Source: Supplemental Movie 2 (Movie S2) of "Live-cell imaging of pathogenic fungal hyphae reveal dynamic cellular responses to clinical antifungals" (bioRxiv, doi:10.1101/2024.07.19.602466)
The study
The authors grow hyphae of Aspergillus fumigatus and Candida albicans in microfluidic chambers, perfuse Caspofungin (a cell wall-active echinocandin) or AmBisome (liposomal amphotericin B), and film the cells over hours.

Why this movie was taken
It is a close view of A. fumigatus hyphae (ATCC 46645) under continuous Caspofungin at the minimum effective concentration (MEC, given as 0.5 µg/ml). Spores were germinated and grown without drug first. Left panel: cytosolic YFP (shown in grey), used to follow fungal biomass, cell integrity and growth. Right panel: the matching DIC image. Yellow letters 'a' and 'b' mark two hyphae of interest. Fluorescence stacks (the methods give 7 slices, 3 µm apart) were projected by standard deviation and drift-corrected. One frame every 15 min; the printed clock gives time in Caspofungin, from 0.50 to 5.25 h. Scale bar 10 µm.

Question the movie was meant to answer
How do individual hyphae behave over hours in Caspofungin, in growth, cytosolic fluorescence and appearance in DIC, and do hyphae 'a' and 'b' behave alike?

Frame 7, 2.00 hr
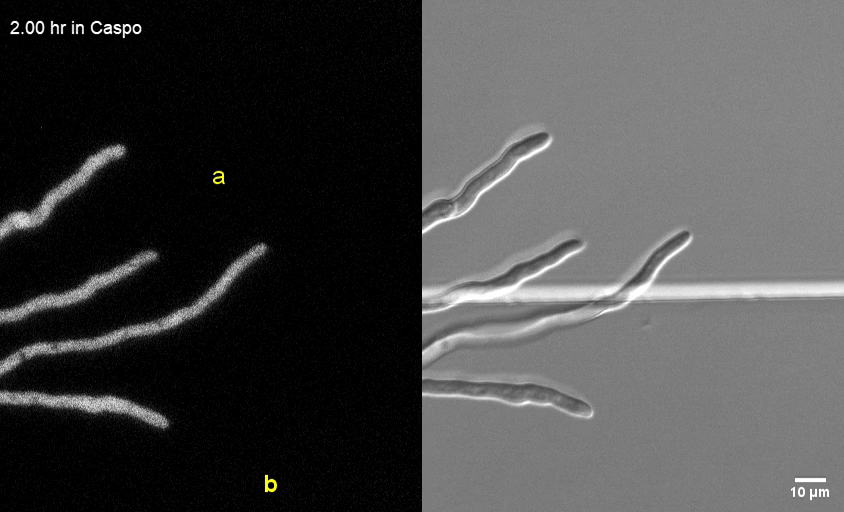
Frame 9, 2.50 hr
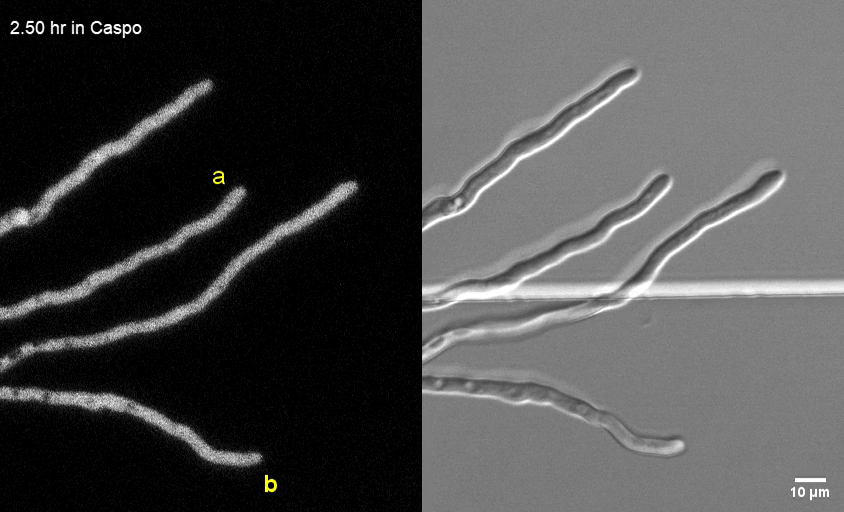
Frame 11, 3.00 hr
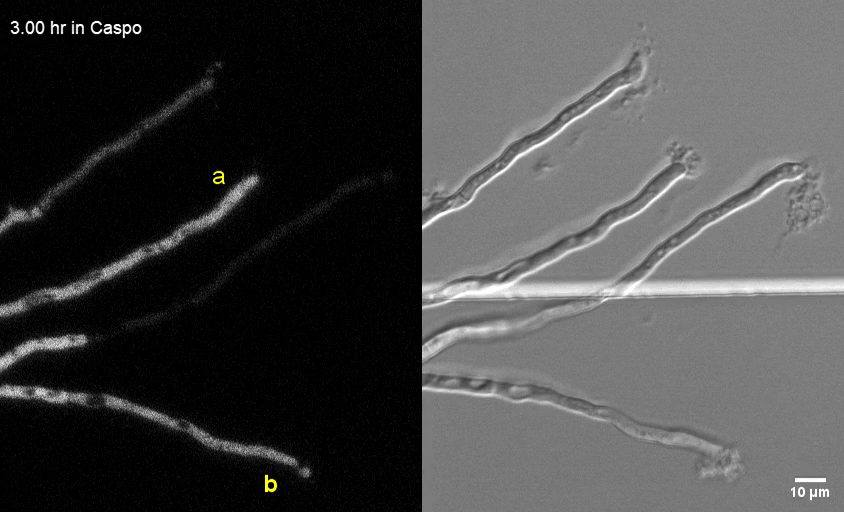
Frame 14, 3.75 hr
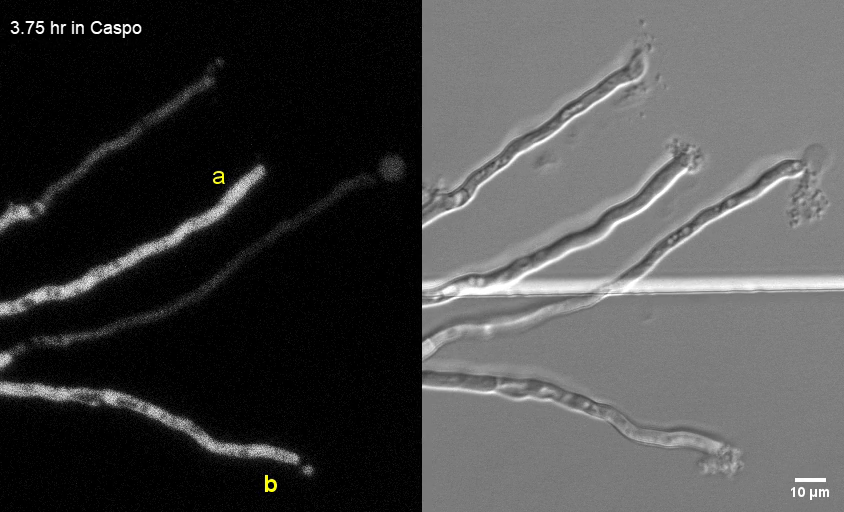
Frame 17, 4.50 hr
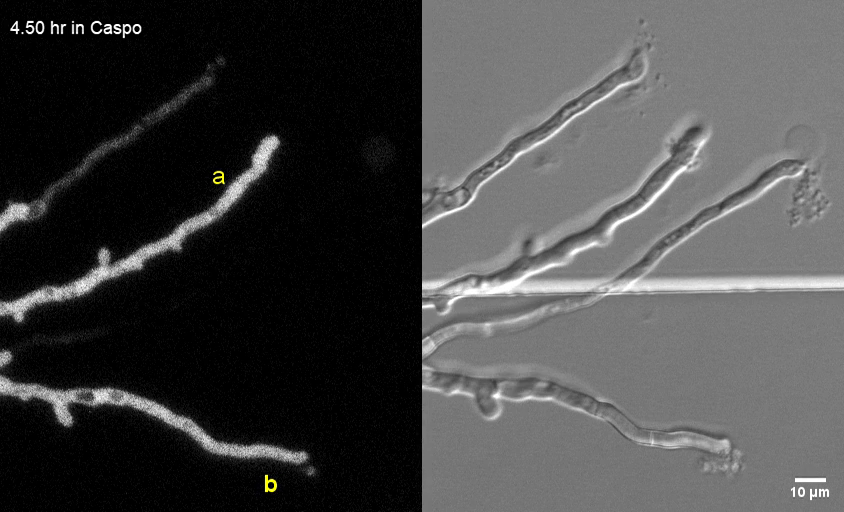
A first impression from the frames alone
Refilling is faster in the hypha without a visible sealing boundary, suggesting septal closure trades protection against rescue. 'a' dims along its entire visible length with no septal boundary in view and recovers much of its signal within one 15 min interval. 'b' dims only ahead of a cross-wall and refills gradually to about 3.75 h. The leader and uppermost hypha, which show sharp boundaries, do not recover their apical compartments. Cytoplasm flowing in from connected compartments would explain the quick return in 'a' better than new YFP synthesis and maturation. The idea that open pores help rescue while closed pores isolate is inference from four hyphae.

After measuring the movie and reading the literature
Some burst fungal tips refill behind sharp boundaries
After the drug bursts a mould filament's tip, four of six burst tip cells with a sharp boundary behind them regained their fluorescence, one faster than the single filament with no boundary in view, so these movies do not support the idea that a visible boundary slows or prevents rescue; whether pores were open, and where the new cytosol came from, was not tested.

What these movies cannot test comes first: no marker shows pore state, nothing traces cytosol between compartments, and protein synthesis was not blocked. Cause and mechanism stay open. What can be tested is whether a visible boundary goes with poor or slow refilling.

Caspofungin bursts Aspergillus fumigatus tips, and some emptied compartments come back. The first reader proposed that 'a', with no cross-wall in view, refills faster than 'b' through open pores, so that sealing protects neighbours but costs rescue.

The dimming pattern is real: 'a' loses about a third of its signal along its whole visible length, 'b' 35-46% only beyond a cross-wall. The speed contrast is weaker than described. In 15 minutes 'a' regains 37% of its loss and 'b' 33%, with overlapping intervals; full return takes 45 and about 75 minutes. The slope of 'a' is about 1.4 times steeper, but this is one hypha of each kind, with lysis timed only to 15 minutes. The chamber edge crosses the base of 'a', so a boundary there could be missed.

Across the main movie and Movie 1, six traced burst tips have a sharp boundary. Four refill: main 'b', Movie 1 'a', and two at upper left in Movie 1. Two do not: the leader and the top hypha. One upper-left hypha regains about 35% of its pre-lysis signal in one interval, faster than the whole shaft of 'a'. Movie 1 'a' has a septum before bursting, and its neighbour brightens during refilling. These hyphae were not a random sample.

Some results go the other way. The fastest hypha fills partly from its base, and in its neighbour the bin behind the boundary drops once before returning. Either could mean flow across an imperfect boundary. Estimated synthesis, about 16% per 15 minutes from undrugged growth, cannot explain a 35% step and is probably too high for drugged cells. Re-inflation contributes, since diameter recovers. Depth of loss does not separate survivors cleanly.

In the leader, a second compartment empties as the burst one briefly brightens and a ball outside lights up; all fade. If cytosol crossed there, it was lost. That is one event.

The authors already report this recovery as resuscitative growth; their published version gives 45 minutes for hypha 'a', as measured here, and 33 of 81 tips. Septal protection and residual cytoplasm are known from cut A. niger hyphae. The observation is partly confirmed. The proposed trade-off is not supported by 6 boundary hyphae and one without, although inflow itself is not excluded.

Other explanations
1. Open pores make 'a' faster by inflow (first reader): about 20%. For: whole-length dimming, slope about 1.4 times that of 'b', hints of base-first filling in UL2. Against: the apex of 'a' leads (1.05 v 0.65 at the base, frame 11); 4 of 6 boundary hyphae refill, one faster. Fifteen-minute frames could hide a front. Inflow as a source is not excluded; the link to a visible boundary is what fails.
2. Depth of loss sets the outcome: about 40% as a contributor. For: main 'a' and 'b' keep 65-69% and recover; the leader keeps about 8% and does not. Against: Movie 1 UL1 recovers from about 24% (35 of 148) while the main-movie top hypha stays down at 26%.
3. Re-inflation and optics: about 50% as a contributor to the early rise; width recovers, but core signal rises too.
4. Unequal time since lysis within the 15 min interval: likely adds to the a/b gap; cannot be resolved.
5. Cytosol crossing a failed boundary as further loss: in the leader at frame 14 the second compartment falls 158 -> 35 as the apical compartment briefly rises 3 -> 17 and an outside ball lights up 0 -> 37.5; all then fade. One event. Passage is inferred from timing; the route (pore, broken septum or burst ingrowing tip) is unresolved.

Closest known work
Nearest: PMC12884456 (opened), the published version of the source: same movies and same recovery. What is left as new is only a small tally, 4 of 6 boundary hyphae refilling, and the intensity curves.
PMC5519613 (opened): laser-cut A. niger. Same theme: residual cytoplasm (86% left in hyphae that continued, 62% in those that stopped) and a septum between apex and cut, independent of its state, as best predictor of continued growth. Differs: second compartment cut, no drug, no refilling measured.
PMC11069582 (opened): states that septal plugging confines echinocandin lysis to the tip compartment and that regrowth starts behind it; no refilling of the lysed compartment in the passages found.
PMC13321839 (opened): tip lysis and chitin; word search found no recovery of lysed compartments.
Abstracts only: PMC8376064, PMC10964416 (septation protects against echinocandins); PMC5656841, PMC10023807 (wounding closes septal pores).

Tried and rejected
Base-to-tip front: not seen in main 'a', 'b' or Movie 1 'a'; partly seen in UL2. In Movie 1 'a' the zone beside the boundary stays darkest, but a vacuole could cause this. In 'b' the first segment dips again at frame 14 (0.86 -> 0.73), beside a vacuole-like body in DIC. Display or lamp change: rejected by stable background and neighbours. Retained fraction as a clean predictor: rejected by UL1 against the top hypha. A boundary as a reliable shield: not clean either, since the top hypha's subapical compartment dimmed by 44% and the leader's second compartment was lost. Movie 1 'b' late rise to 117 not used, because its fixed trace crosses a crowded area. S3 by fixed box: 81418 -> 40419, 34% of the loss regained in 15 min and all by about 90 min, though the hypha moves slightly. Movie 1 is 8-bit pseudocolour with unknown display scaling, so comparison of rates with the main movie is approximate.

